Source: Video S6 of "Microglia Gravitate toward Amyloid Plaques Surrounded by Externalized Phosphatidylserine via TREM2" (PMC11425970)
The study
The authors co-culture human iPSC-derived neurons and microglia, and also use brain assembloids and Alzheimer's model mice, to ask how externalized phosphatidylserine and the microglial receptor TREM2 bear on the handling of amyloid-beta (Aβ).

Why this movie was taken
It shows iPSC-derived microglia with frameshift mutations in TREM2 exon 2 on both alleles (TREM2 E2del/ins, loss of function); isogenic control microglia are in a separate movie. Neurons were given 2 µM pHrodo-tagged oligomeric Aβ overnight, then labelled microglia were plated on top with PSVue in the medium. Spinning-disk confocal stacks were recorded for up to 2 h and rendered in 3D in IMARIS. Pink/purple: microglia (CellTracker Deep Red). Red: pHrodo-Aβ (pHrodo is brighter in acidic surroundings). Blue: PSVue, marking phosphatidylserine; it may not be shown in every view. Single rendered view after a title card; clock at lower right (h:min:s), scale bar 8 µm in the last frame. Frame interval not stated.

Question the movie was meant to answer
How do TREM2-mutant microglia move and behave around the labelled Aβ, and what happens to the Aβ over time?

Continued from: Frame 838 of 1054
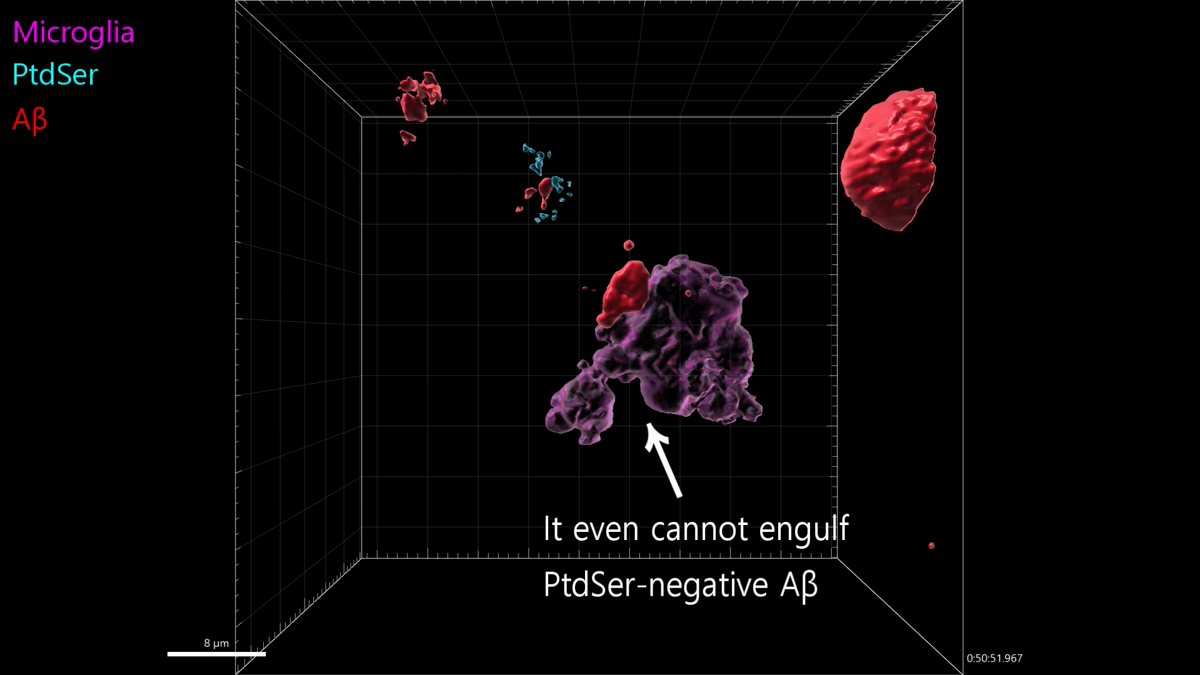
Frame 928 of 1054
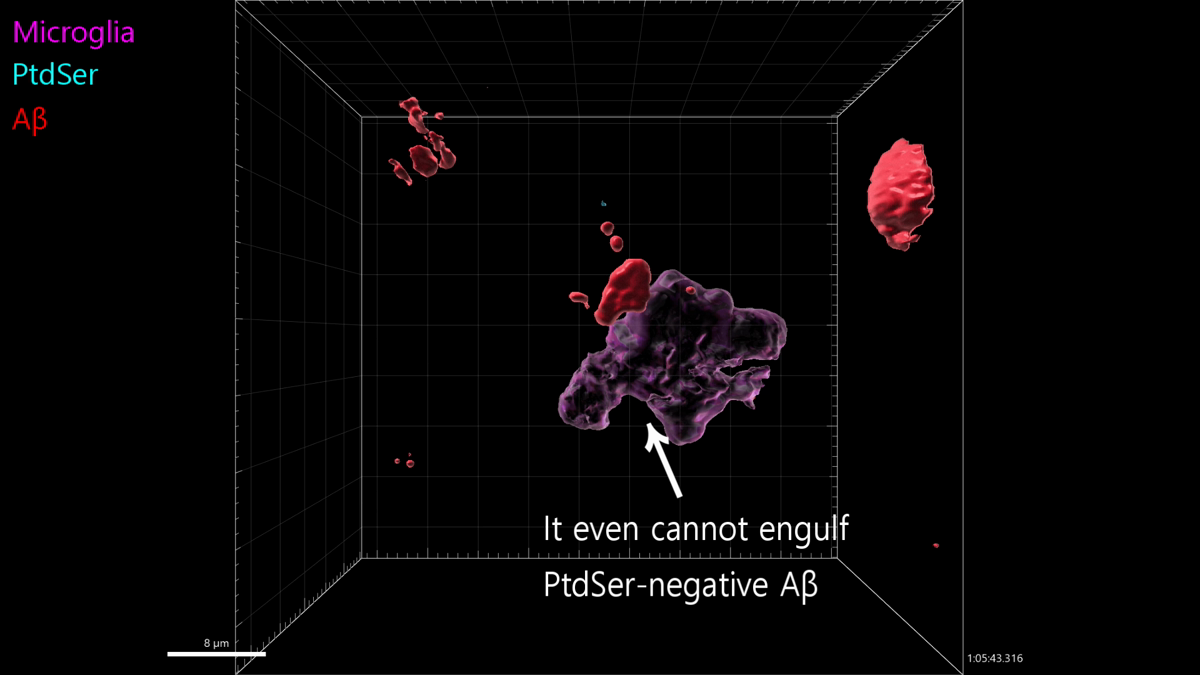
The TREM2-mutant microglial cell has now stayed against the PSVue-negative Aβ for about 42 minutes without engulfing it, and the Aβ keeps its place while its pHrodo-bright area grows by another tenth or so. Small Aβ specks also gather around it, so acidic Aβ seems to be accumulating outside the microglia rather than being cleared. The cell is not inert: two round bulges appear by about 60 min and are gone by 63, probably blebs driven by cortical contraction. It then extends a broad lobe away from the Aβ while the neck of the trailing bulb widens. Remodelling without cup closure favours a capture defect over paralysis. The tiny Aβ speck within its outline is present at 57 and 60 min, missing at 63 and back at the same spot by 66, shifting by less than half a micrometre while the cell reshapes. That suits a faint object fixed on the neuronal side better than a microglial phagosome, so slight uptake is not supported.

A second mutant cell appears over the distant Aβ fragments at 57 min, hiding them, and is gone by 60 with Aβ visible there again, so no lasting clearance is evident.

The PSVue-flecked Aβ disappears by 60 min without visible microglial contact, consistent with disintegration, dimming or drift; only one minute PSVue speck shows at 66 min. The large Aβ mass loses about 60% of its apparent area between 54 and 60 min, untouched, then partly regains it, so it probably shifted partly out of the imaged volume.

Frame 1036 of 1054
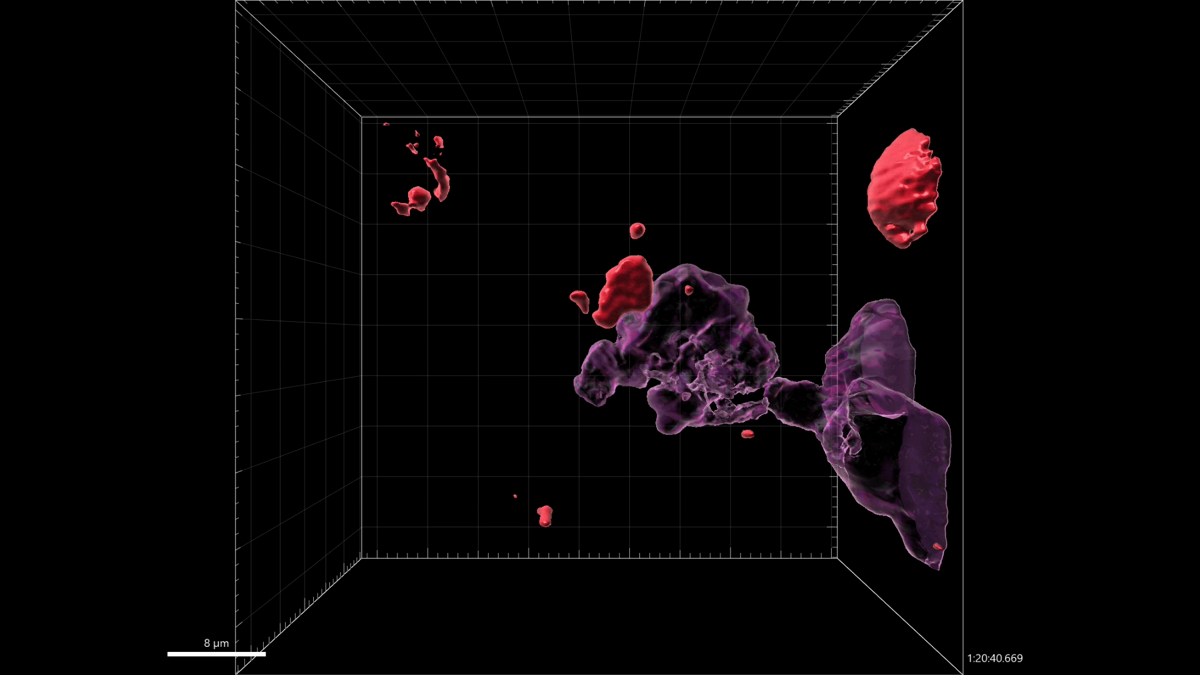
The TREM2-mutant microglial cell has now stayed beside the PSVue-negative Aβ for about 57 minutes without enclosing it, and the pHrodo-bright Aβ has grown to about 1.7 times its area at first contact. Growth outside the cell is the opposite of clearance and fits continuing Aβ build-up or acidification on the neuronal side, though a shift in depth could add to it. The microglial cortex remains active: one round bleb-like bulge at about 69 min becomes two by 72 min and both are gone by 75, while the broad lobe facing away from the Aβ draws in.

A large second mutant cell enters by about 75 min with curled, ruffle-like edges, and by 81 min a blunt process about 5 µm long, probably its own, bridges to the first cell. Protrusion is therefore preserved, but it reaches another microglial cell rather than Aβ. The Aβ speck within the newcomer's outline was already there before it arrived, so overlap is likelier than uptake.

No PSVue is seen from 69 min on, so phosphatidylserine-dependent capture is no longer being tested. The persistence of PSVue-negative Aβ fits failed engulfment, but sparing of intact neuronal material remains possible.

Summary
Microglia clear stressed neurons and debris by recognising surface cues such as phosphatidylserine, closing an actin-driven cup around the target and acidifying it. TREM2 contributes to recognition and signalling in other work. At 3 min, PSVue coats one large pHrodo-Aβ mass while a smaller Aβ cluster lacks it. TREM2-mutant microglia appear by 6 min and extend or move up to about 20 µm in 3 min, so motility survives. Between 18 and 24 min, one cell's arm crosses the phosphatidylserine-bearing Aβ and withdraws, leaving the Aβ outside. That cell then abuts the PSVue-negative Aβ from 24 to about 81 min. It extends and retracts lobes and blebs but never encloses the cluster, whose pHrodo-bright area grows to about 1.7 times its size at first contact. The PSVue coat thins, rebounds by 36 min and is absent by 60 min apart from a speck at 66; its Aβ fragments and disappears by 60 min without further visible microglial contact. By 81 min a process joins a second mutant cell to the first.

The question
Partly. TREM2-mutant microglia move and remodel, touch or closely approach Aβ, but do not visibly engulf the main targets. The clearest evidence is the PSVue-negative Aβ, still outside the adjacent cell at frames 535, 709 and 1036 and larger at the end. Evidence for phosphatidylserine-positive Aβ is weaker: frames 328–535 show one brief probable contact, when little PSVue remained. "Avoidance" is the authors' reading; failed recognition or cup closure fits equally well. Aβ fate varies: one cluster grows, and some fragments or disappears without evident uptake. A speck in a cup-like microglial lobe at frame 709 leaves limited uptake possible; the speck in the main cell's outline (frames 838–1036) stays at one fixed spot, so overlap is likelier. In the isogenic-control movie, Aβ and PSVue lie inside several microglia from early on, and the Aβ within microglial outlines rises three- to fourfold in about 50 min, the contrast expected if TREM2 aids capture. That is one field, with some cells already loaded at first view and surfaces rendered separately, so it supports a link to TREM2 without measuring it. In other work, human TREM2-knockout microglia also take up less Aβ (PMC7584603).

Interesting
First, phosphatidylserine-bearing Aβ fragments and disappears largely without visible microglial contact, while its PSVue coat thins and rebounds. A dying neuron may be disintegrating and exposing lipid intermittently. The loss is clear, but its cause is uncertain because drift or pHrodo dimming could contribute. Adding a neuronal membrane label, a pH-insensitive Aβ tag and a death dye would separate these.

Second, PSVue-negative Aβ grows while a mutant cell presses against it. Neuronal endolysosomes may still be filling or acidifying; in other work, neurons accumulate internalised Aβ42 oligomers there (PMC7658065). The growth is well supported, but its cause is a guess. A pH-insensitive tag and a neuronal lysosome marker, with and without microglia, would test it.

Third, the mutant cell repeatedly blebs and keeps a trailing bulb for about an hour, and a second mutant cell meets it at about 81 min. The shapes may reflect poor rear retraction, excess contractility or early stress; the contact could allow cargo sharing, since in other work microglia pass α-synuclein through intercellular connections (PMC8527836). A link to TREM2 and any exchange are guesses. Actin, myosin and caspase reporters, with only one microglial population preloaded with Aβ, would test both.

